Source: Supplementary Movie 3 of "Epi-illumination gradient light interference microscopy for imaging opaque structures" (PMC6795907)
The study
The authors build epi-GLIM, a label-free phase microscope that works in reflection. It adds controlled phase shifts to reflected-light DIC and combines four intensity frames into one image. They try it on wafers, cultured cells, tissues and whole animals.

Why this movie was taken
It is the time-lapse example of a live, unlabelled larval zebrafish, about 7 days post fertilization by the movie's description (the Methods say about 5-6 days), with a 10x/0.3NA objective. No genotype or treatment is given. It is a single grey panel with no fluorescent marker. Grey level should report the phase gradient along one direction (the shear), giving a relief-like look; it is not a direct measure of height or of the amount of material. The paper does not say which body region is shown, and no structures are labelled. The printed clock runs from 0 to 208 s over 88 frames, about 2.4 s apart if evenly spaced. Scale bar 200 µm.

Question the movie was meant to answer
What detail can be seen inside a live, unlabelled larva in reflection, and what, if anything, moves or changes over time?

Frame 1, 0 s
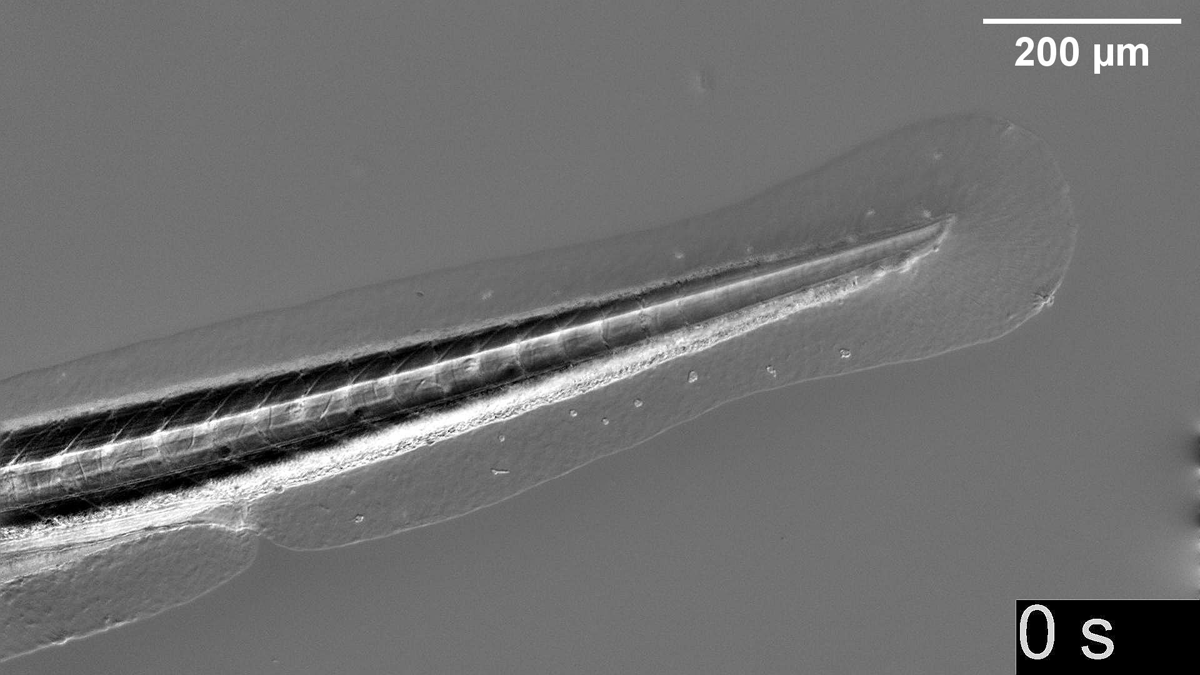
This is the tail of a zebrafish larva, built to bend and push water. The notochord is its flexible rod: in fish larvae, large vacuolated cells press outward against a tight sheath, so the rod resists shortening while muscle on either side bends it. Here box-like compartments along the axis probably mark those cells, and the regular oblique lines crossing the trunk fit the myosepta, the connective sheets that separate the segmental muscle blocks and transmit their pull. The axis tapers to a point inside the median fin fold, a thin epidermal double sheet normally stiffened by collagen-like actinotrichia. The ventral fold is interrupted by a notch, probably the vent, where the gut and kidney ducts open. The granular strip below the axis lies where the caudal artery and vein run, but no vessel wall or blood cell can be identified yet.

The tail is extended and almost straight, with a smooth fin outline except for a small ruffled spot on the distal ventral margin, perhaps a minor injury or adhering material. Small bodies in the ventral fold could be cells or surface particles. One frame cannot show circulation or contraction; the series tests whether blood flow, muscle twitches or cell movement can be seen without labels. Strong contrast along the axis reflects phase gradients, not tissue density.

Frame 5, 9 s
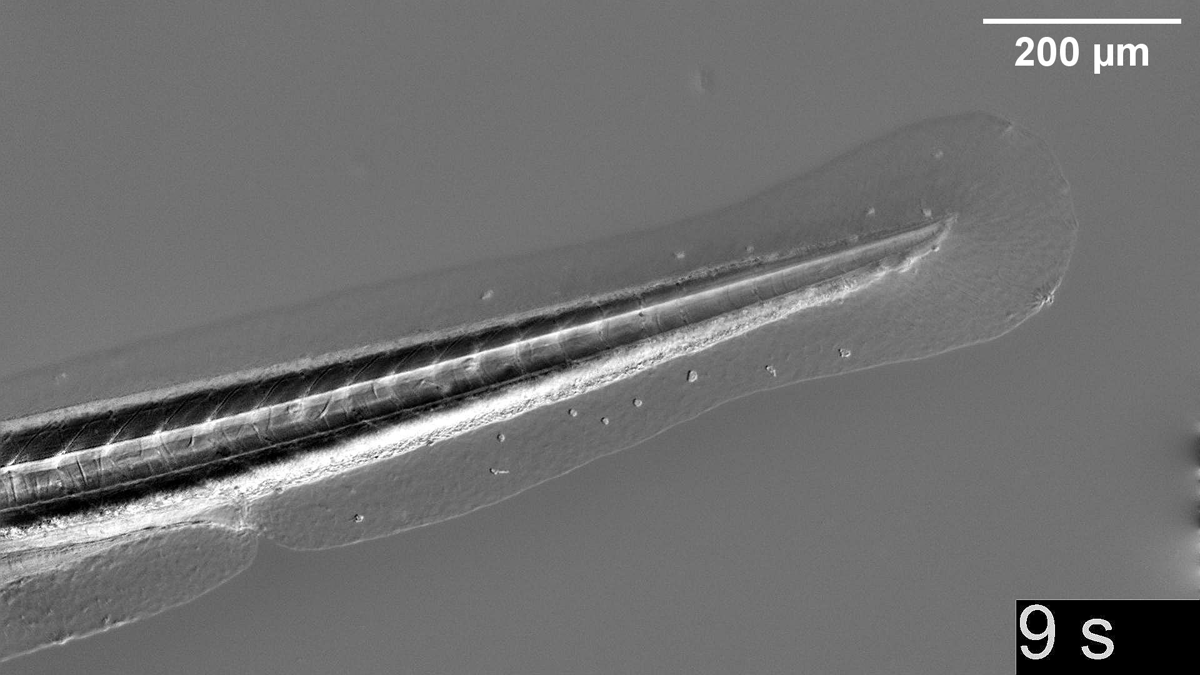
Blood circulates through this resting tail. The granular strip below the notochord, probably the caudal vein, gets an almost entirely new fine texture in each interval of about 2.4 s, while the epidermis and muscle septa beside it keep theirs. The same turnover marks a finer line along the notochord's ventral border, probably the caudal artery, and one curved line per segment that climbs to another along the dorsal muscle edge. That ladder matches the larval plan of axial vessels, intersegmental vessels and dorsal longitudinal vessel (PMC10721208), and small dark beads that change place along its rungs are probably blood cells. Focus alone would not renew texture only where vessels should lie.

The trunk makes no visible bend. The transverse walls inside the anterior notochord stand out by 9 s while the dorsal fin margin fades, probably a small focus shift. The crisper walls support the vacuolated-cell reading, although lines repeating once per segment across the notochord are vessels passing over it. The bodies in the ventral fold stay in place; crawling immune cells would typically move only a micrometre or two in this time.

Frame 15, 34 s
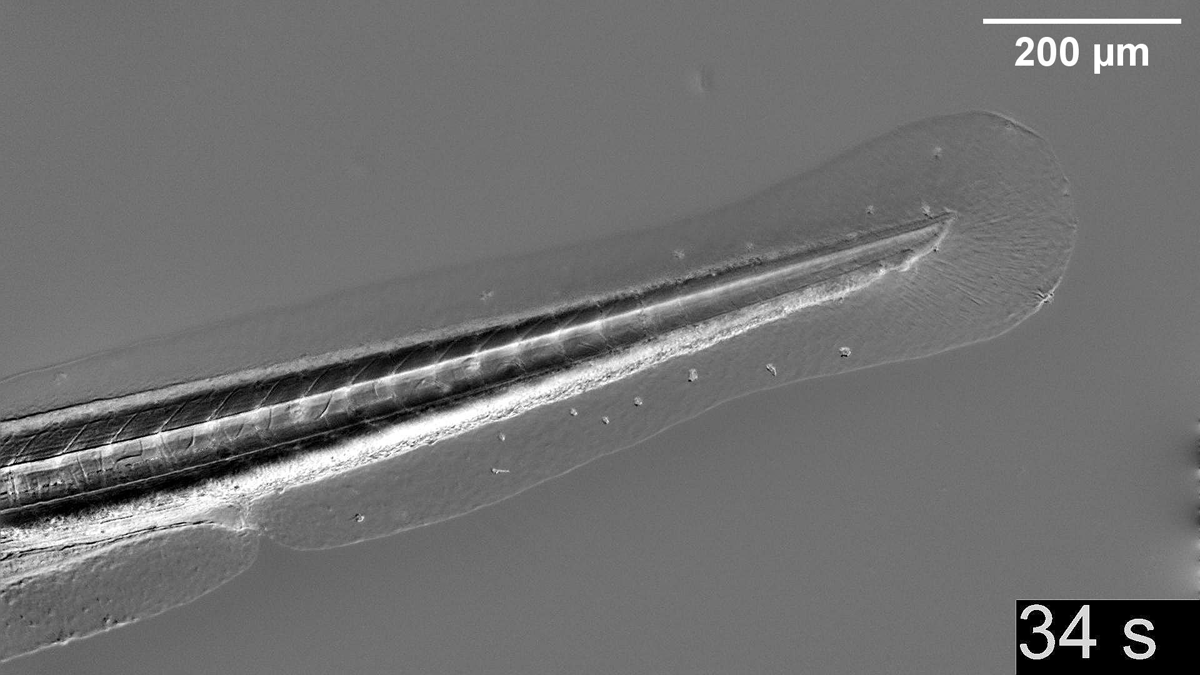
Between 31 and 34 s the tail starts to turn slightly as one straight rod. The trunk end in view dips ventrally by nearly 1 µm while the notochord tip rises dorsally by about half a micrometre, and the axis between them stays straight. The trunk borders, oblique septa and hindgut line near the vent gain sharp, dark-edged contours at this moment, as expected if the tail moved between the four exposures that make each image. A stage shift or refocus would hardly rotate the animal, so the larva probably turned, perhaps through a faint movement of the body ahead. Muscle in view shows no bend.

In the fin beyond the notochord tip, fine streaks now fan out toward the margin. This strengthens the reading of actinotrichia, the collagen-like spicules that stiffen the fold in larval fish; their appearance within seconds means they came into focus, not that they grew.

Blood keeps flowing: from 9 to 34 s the caudal vein's texture is replaced at every frame while the septa keep theirs. Brief bright dashes along the notochord at 26 s are too fleeting to identify. The ventral-fold bodies do not crawl.

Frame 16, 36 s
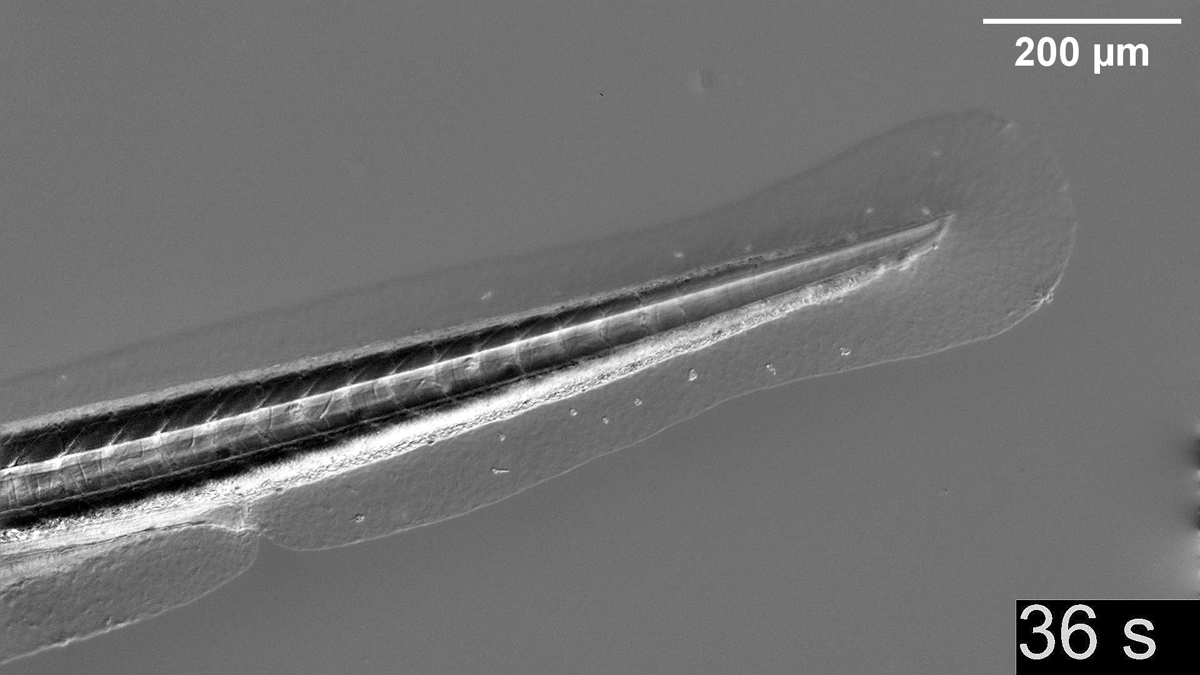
The tail has turned further, not settled back: the notochord tip now sits about 2 µm dorsal of its position at 29-31 s and the trunk end in view about 1.5 µm ventral, a rotation of roughly a quarter of a degree. The axis stays straight to within a fraction of a micrometre, so no local muscle block is bending it; the larva probably pivoted as a whole. What ended within about 2 s was the fast phase, because the sharp dark edges along the trunk border, septa and hindgut line are gone, as expected once the tail is steady during the exposures.

The dorsal fin margin and the small bodies in the dorsal fold blur, yet those in the ventral fold stay crisp, which fits a slight roll or a tilted tail. The fan of probable actinotrichia disappears and a pebbled texture remains, perhaps the epidermal surface. Collagen-like spicules cannot dissolve this fast, so they have probably left focus.

Blood flow continues through the turn: the caudal vein's texture is again almost wholly new, even where surrounding tissue is recognisably the same. No cell crawling is shown.

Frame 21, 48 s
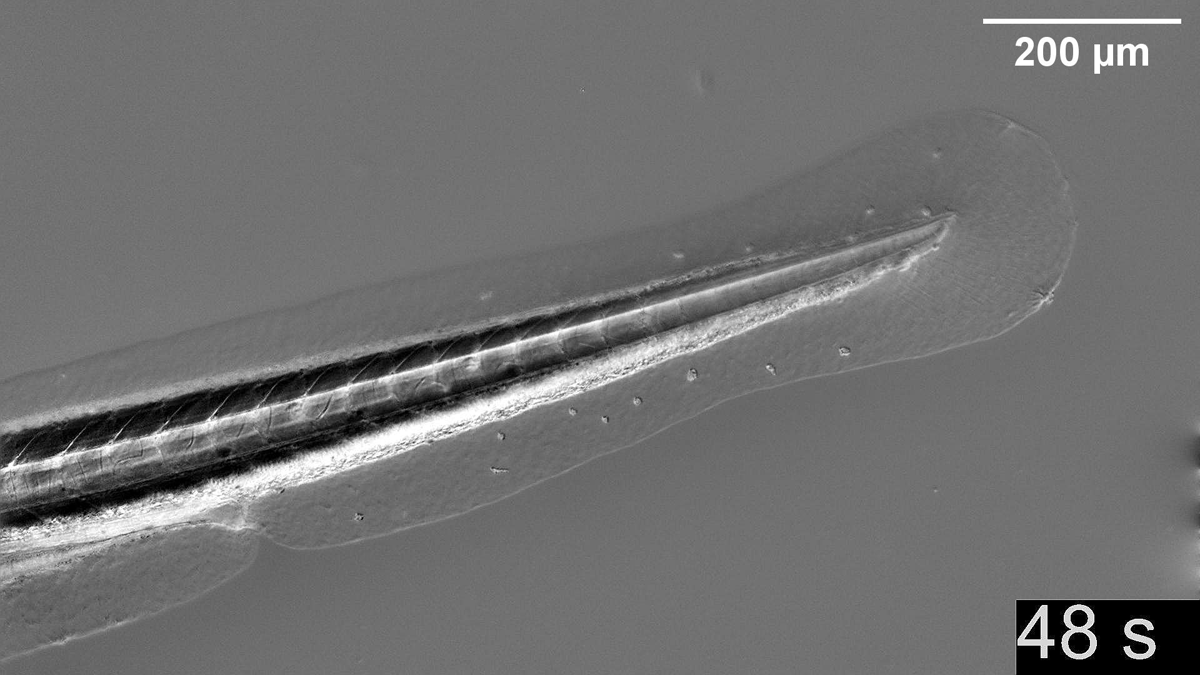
The tail holds its turned position until about 41 s, then swings slowly back; by 48 s about three quarters of the rotation has gone. A fast turn followed by a return over several seconds, with the axis straight throughout, looks more like a larva pivoting and relaxing than a muscle twitch within the tail.

Within the last 2 s another layer also comes into focus, much as at 34 s. The oblique septa sharpen into thin continuous lines and fine streaks reappear in the fin beyond the notochord tip. That the same structures return strengthens the case that they are permanent parts, probably myosepta and actinotrichia. The septa run from the notochord up and back toward the tail tip at roughly 50 µm intervals, as expected for the dorsal arms of chevron-shaped muscle blocks, whose points face the head in fish.

Blood flow goes on throughout: the caudal vein's texture is replaced at every frame, and with the tail quiet the curved intersegmental vessels also stand out by their changing contents. Individual cells cannot be followed from frame to frame.

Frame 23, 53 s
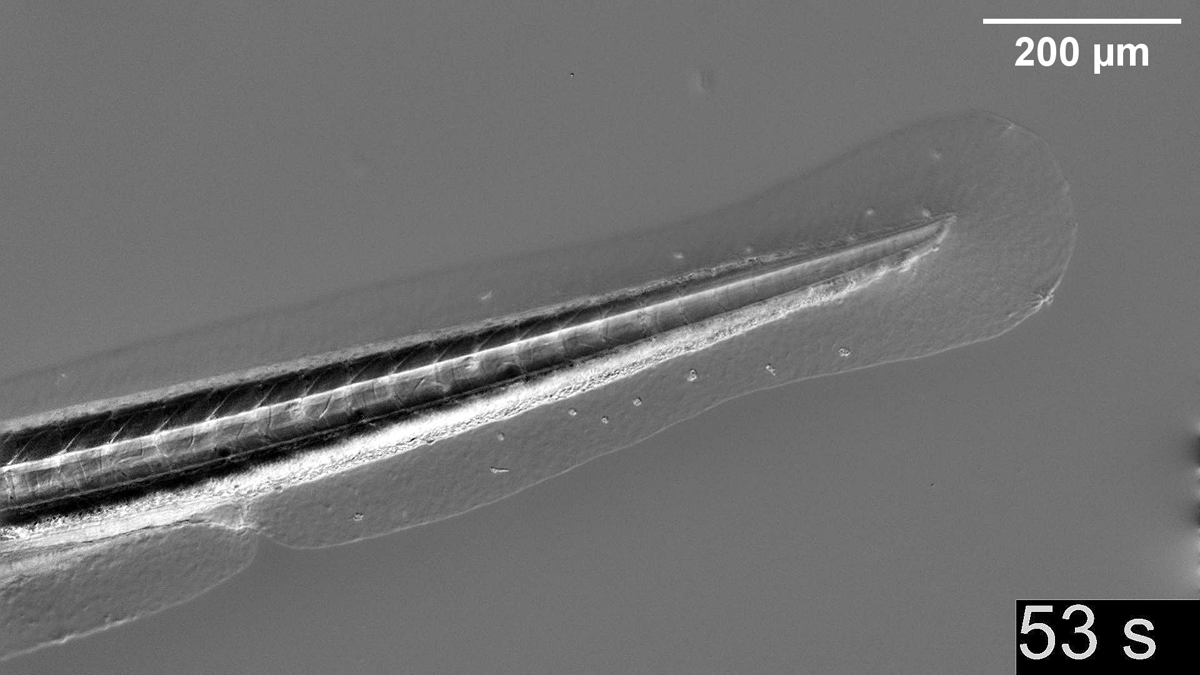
The tail finishes swinging back and by 53 s lies at the angle it had before 34 s, still straight. The layer in focus drifts on as it does so. The probable actinotrichia in the fin beyond the notochord tip are still faintly streaked at 51 s and largely lost by 53 s, while the dorsal fin margin blurs as well. The myosepta, however, remain thin oblique lines, and the notochord's transverse walls keep their positions. At 36 s septa and fin streaks softened together; here they part, which suggests the muscle septa and fin spicules lie at different depths or the tail is slightly tilted in depth. Spacing between septa does not visibly shorten, so this gives no support for a twitch.

The hindgut's lower border sharpens near the vent at 51 s, then softens. Larval guts can contract in waves, but no constriction travels along the tube, so focus is the simpler explanation. The ventral-fold bodies show no crawling. In the caudal vein the texture turns over at each frame as before, so blood keeps moving while everything around it is nearly still.

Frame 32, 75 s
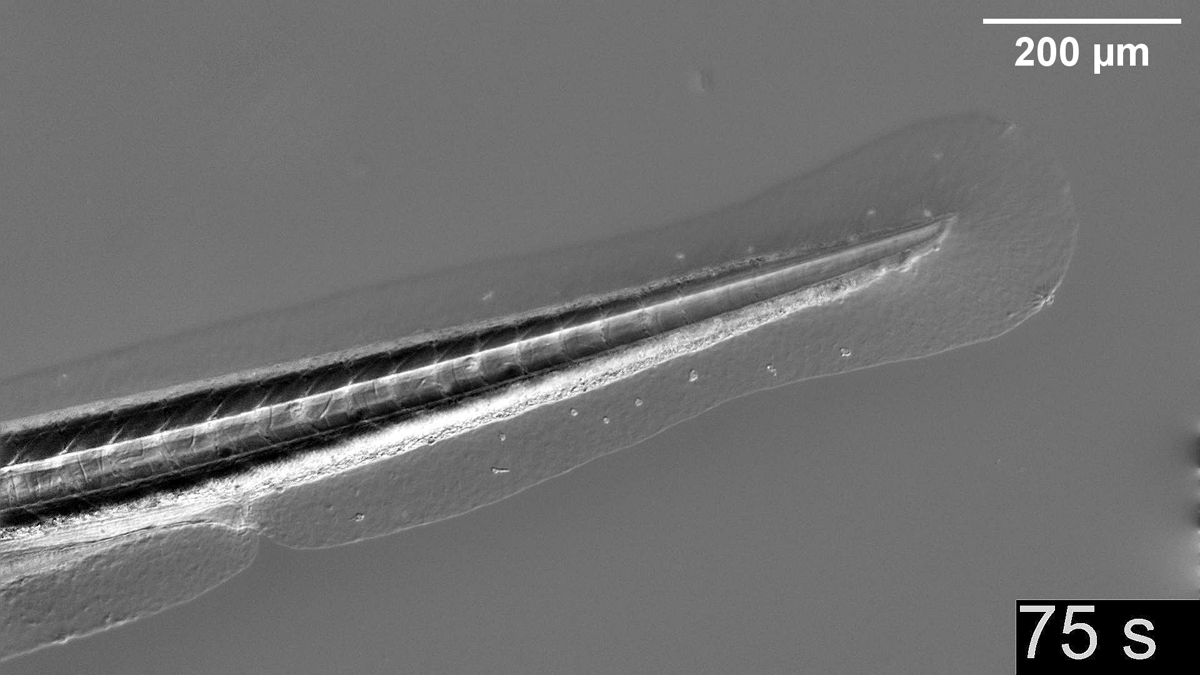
Blood flow is the steady activity of an otherwise resting tail. Over these 22 s the caudal vein's fine texture is replaced at every frame, and dark beads, probably blood cells, change place along the curved intersegmental vessels from one frame to the next. The flow continues along the dorsal muscle edge, so the segmental vessels connect the axial pair to the dorsal longitudinal vessel. Neither direction nor speed can be read: in other larvae blood in the main vessels averages about 0.5 mm/s (PMC9719527), more than a millimetre between frames.

The notochord stays straight and the tail turns by less than a twentieth of a degree. The myosepta are thin lines until about 63 s, then soften to short smudges by 68 s. The dorsal fin margin sharpens briefly at 68 s and fades again, which once more separates fin from septa by depth. Septal spacing does not shorten.

The hindgut outline strengthens at 58 and 63 s and weakens between, without a travelling constriction. The fin-fold bodies show no independent crawling, whereas a speck in the medium beyond the ventral fin drifts about 65 µm, so it is probably loose debris.

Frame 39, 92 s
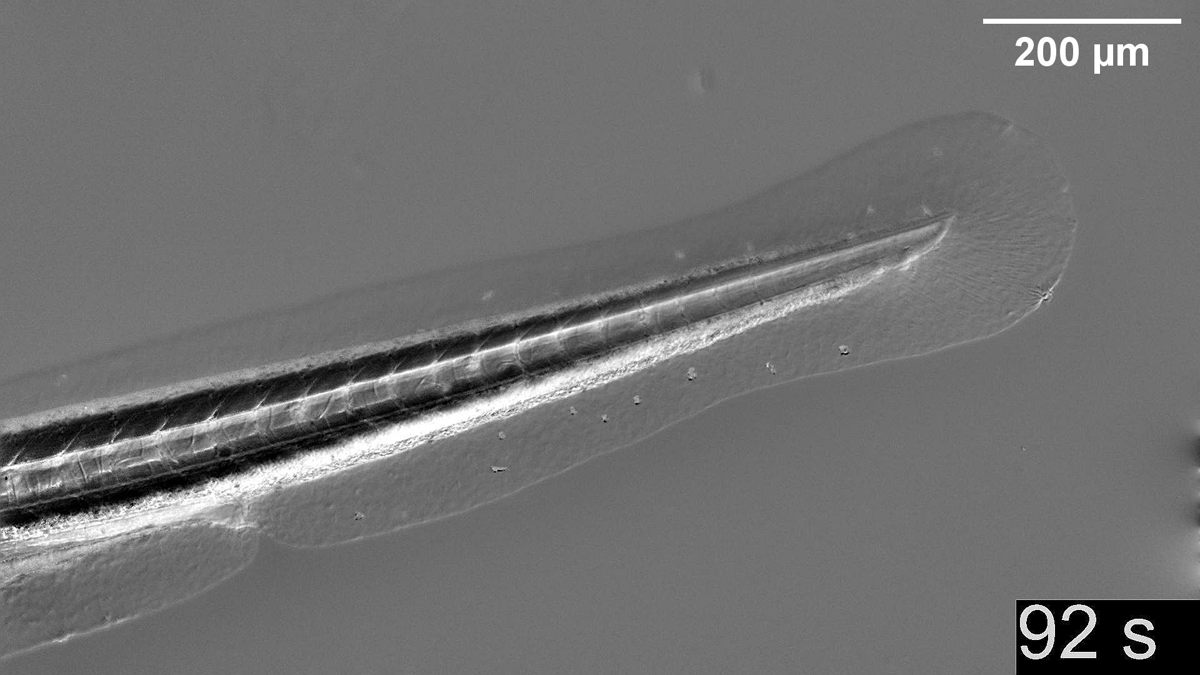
The tail rests until about 89 s, then by 92 s shifts slightly dorsally, most at the notochord tip (about 1 µm), without bending. A distinctly different layer comes into focus at the same time. The probable actinotrichia spread as a clear fan from around the notochord tip toward the fin margin, the arrangement expected of spicules that stiffen a paddle-like larval fin. The hindgut's dark outlines, crisp at 87 s, fade, and the myosepta reduce to short hooks beside the notochord. Spicules, septa and gut therefore probably lie at different depths, and the pairing of septa with fin streaks at 34 and 48 s was not fixed.

Bright strokes appear among the transverse walls of the notochord, so the dashes at 26 s may also have been cell boundaries passing through focus, or edges added by motion between exposures. The small shift could follow faint movement elsewhere in the body. The hindgut shows no travelling constriction.

The circulation does not pause: through these 17 s the texture in the caudal vein is renewed at every frame, while the septa keep theirs.

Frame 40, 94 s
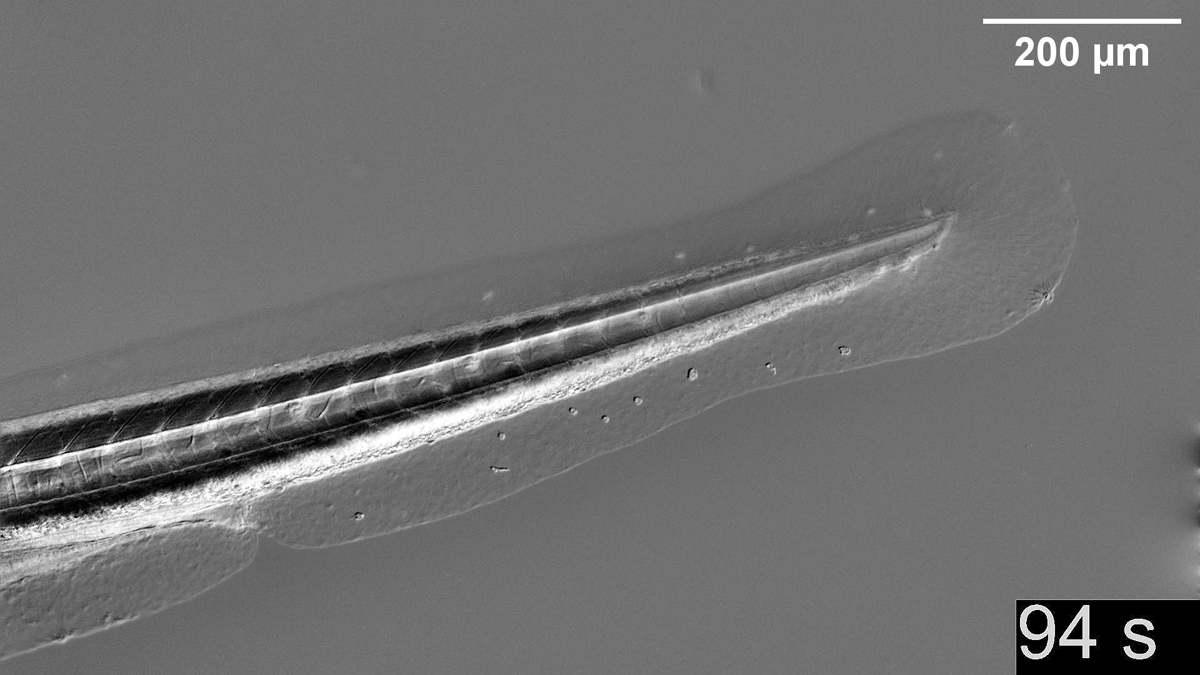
The tail returns within about 2 s to much the same focal layer as before 92 s, but not to its old position: the notochord tip stays about 1 µm dorsal, so the larva has kept a slight new tilt. The short hooks beside the notochord lengthen into thin, continuous myosepta from the same attachment points, with their spacing unchanged, which argues against muscle-block shortening. The hindgut's dark outline returns near the vent, the ventral fold's pebbled surface sharpens, and the fan of probable actinotrichia fades. This swap again puts the spicules at a different depth from septa and gut.

Inside the notochord, several bright strokes from 92 s become thinner, dark-edged outlines in nearly the same places, while others fade. That persistence supports boundaries of vacuolated cells; blood in this tail instead gives texture that is new at every frame, as it is again here in the caudal vein. The hindgut shows no constriction. Since the tilt outlasts the focal change, faint movement of the larva explains the pair better than a focus jolt alone.

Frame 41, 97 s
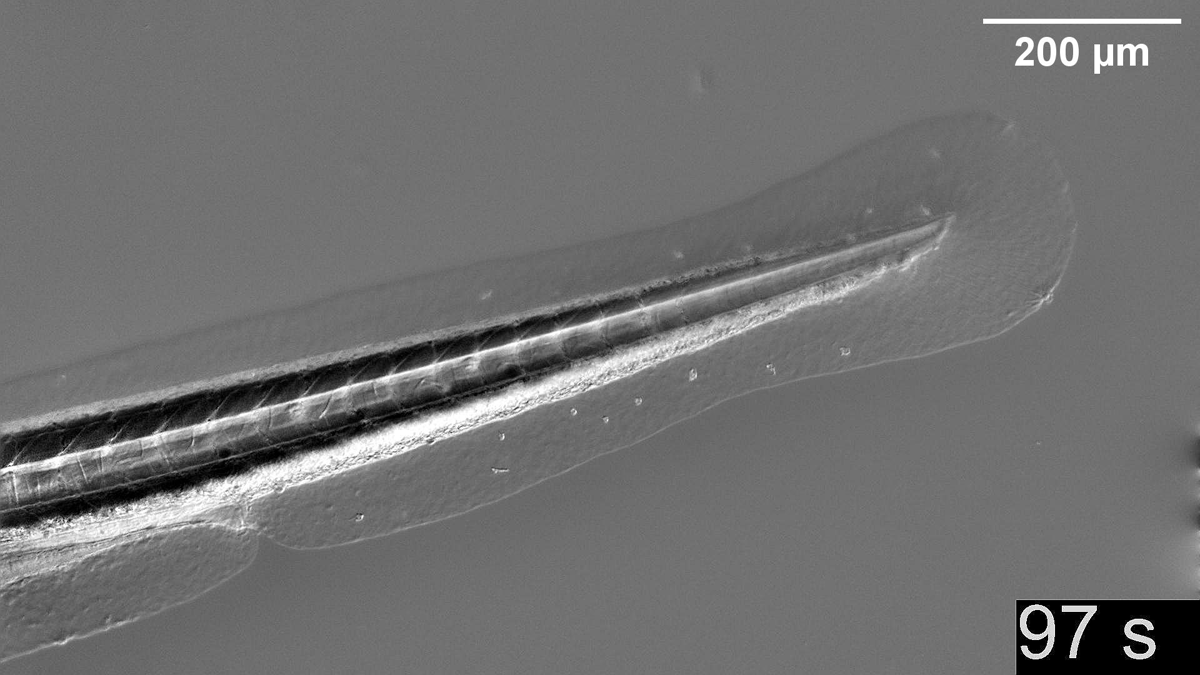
The tail turns a little further, its trunk end dipping ventrally by about 0.7 µm while the notochord tip stays just over 1 µm dorsal. The axis remains straight, so this is a smaller version of the pivot seen at 34-36 s. The myosepta turn from dark-edged lines into brighter, partly fainter ones, but they leave the notochord at the same points, about 50 µm apart, so no muscle block visibly shortens. Inside the notochord, the curved outlines seen at 94 s soften in place while straight transverse walls brighten. Boundaries of tightly packed vacuolated cells, cut at different depths, would probably look like this.

The ventral-fold bodies lose their dark rims without leaving their places, which is not evidence of crawling or shape change. Bodies in the dorsal fold appear displaced headward by about 2 µm, while a blurred speck outside the larva does not move. The shift therefore belongs to the animal or to how its out-of-focus parts are drawn, not to the stage. The hindgut outline persists without a constriction, and the caudal vein's texture again turns over, so blood keeps flowing.

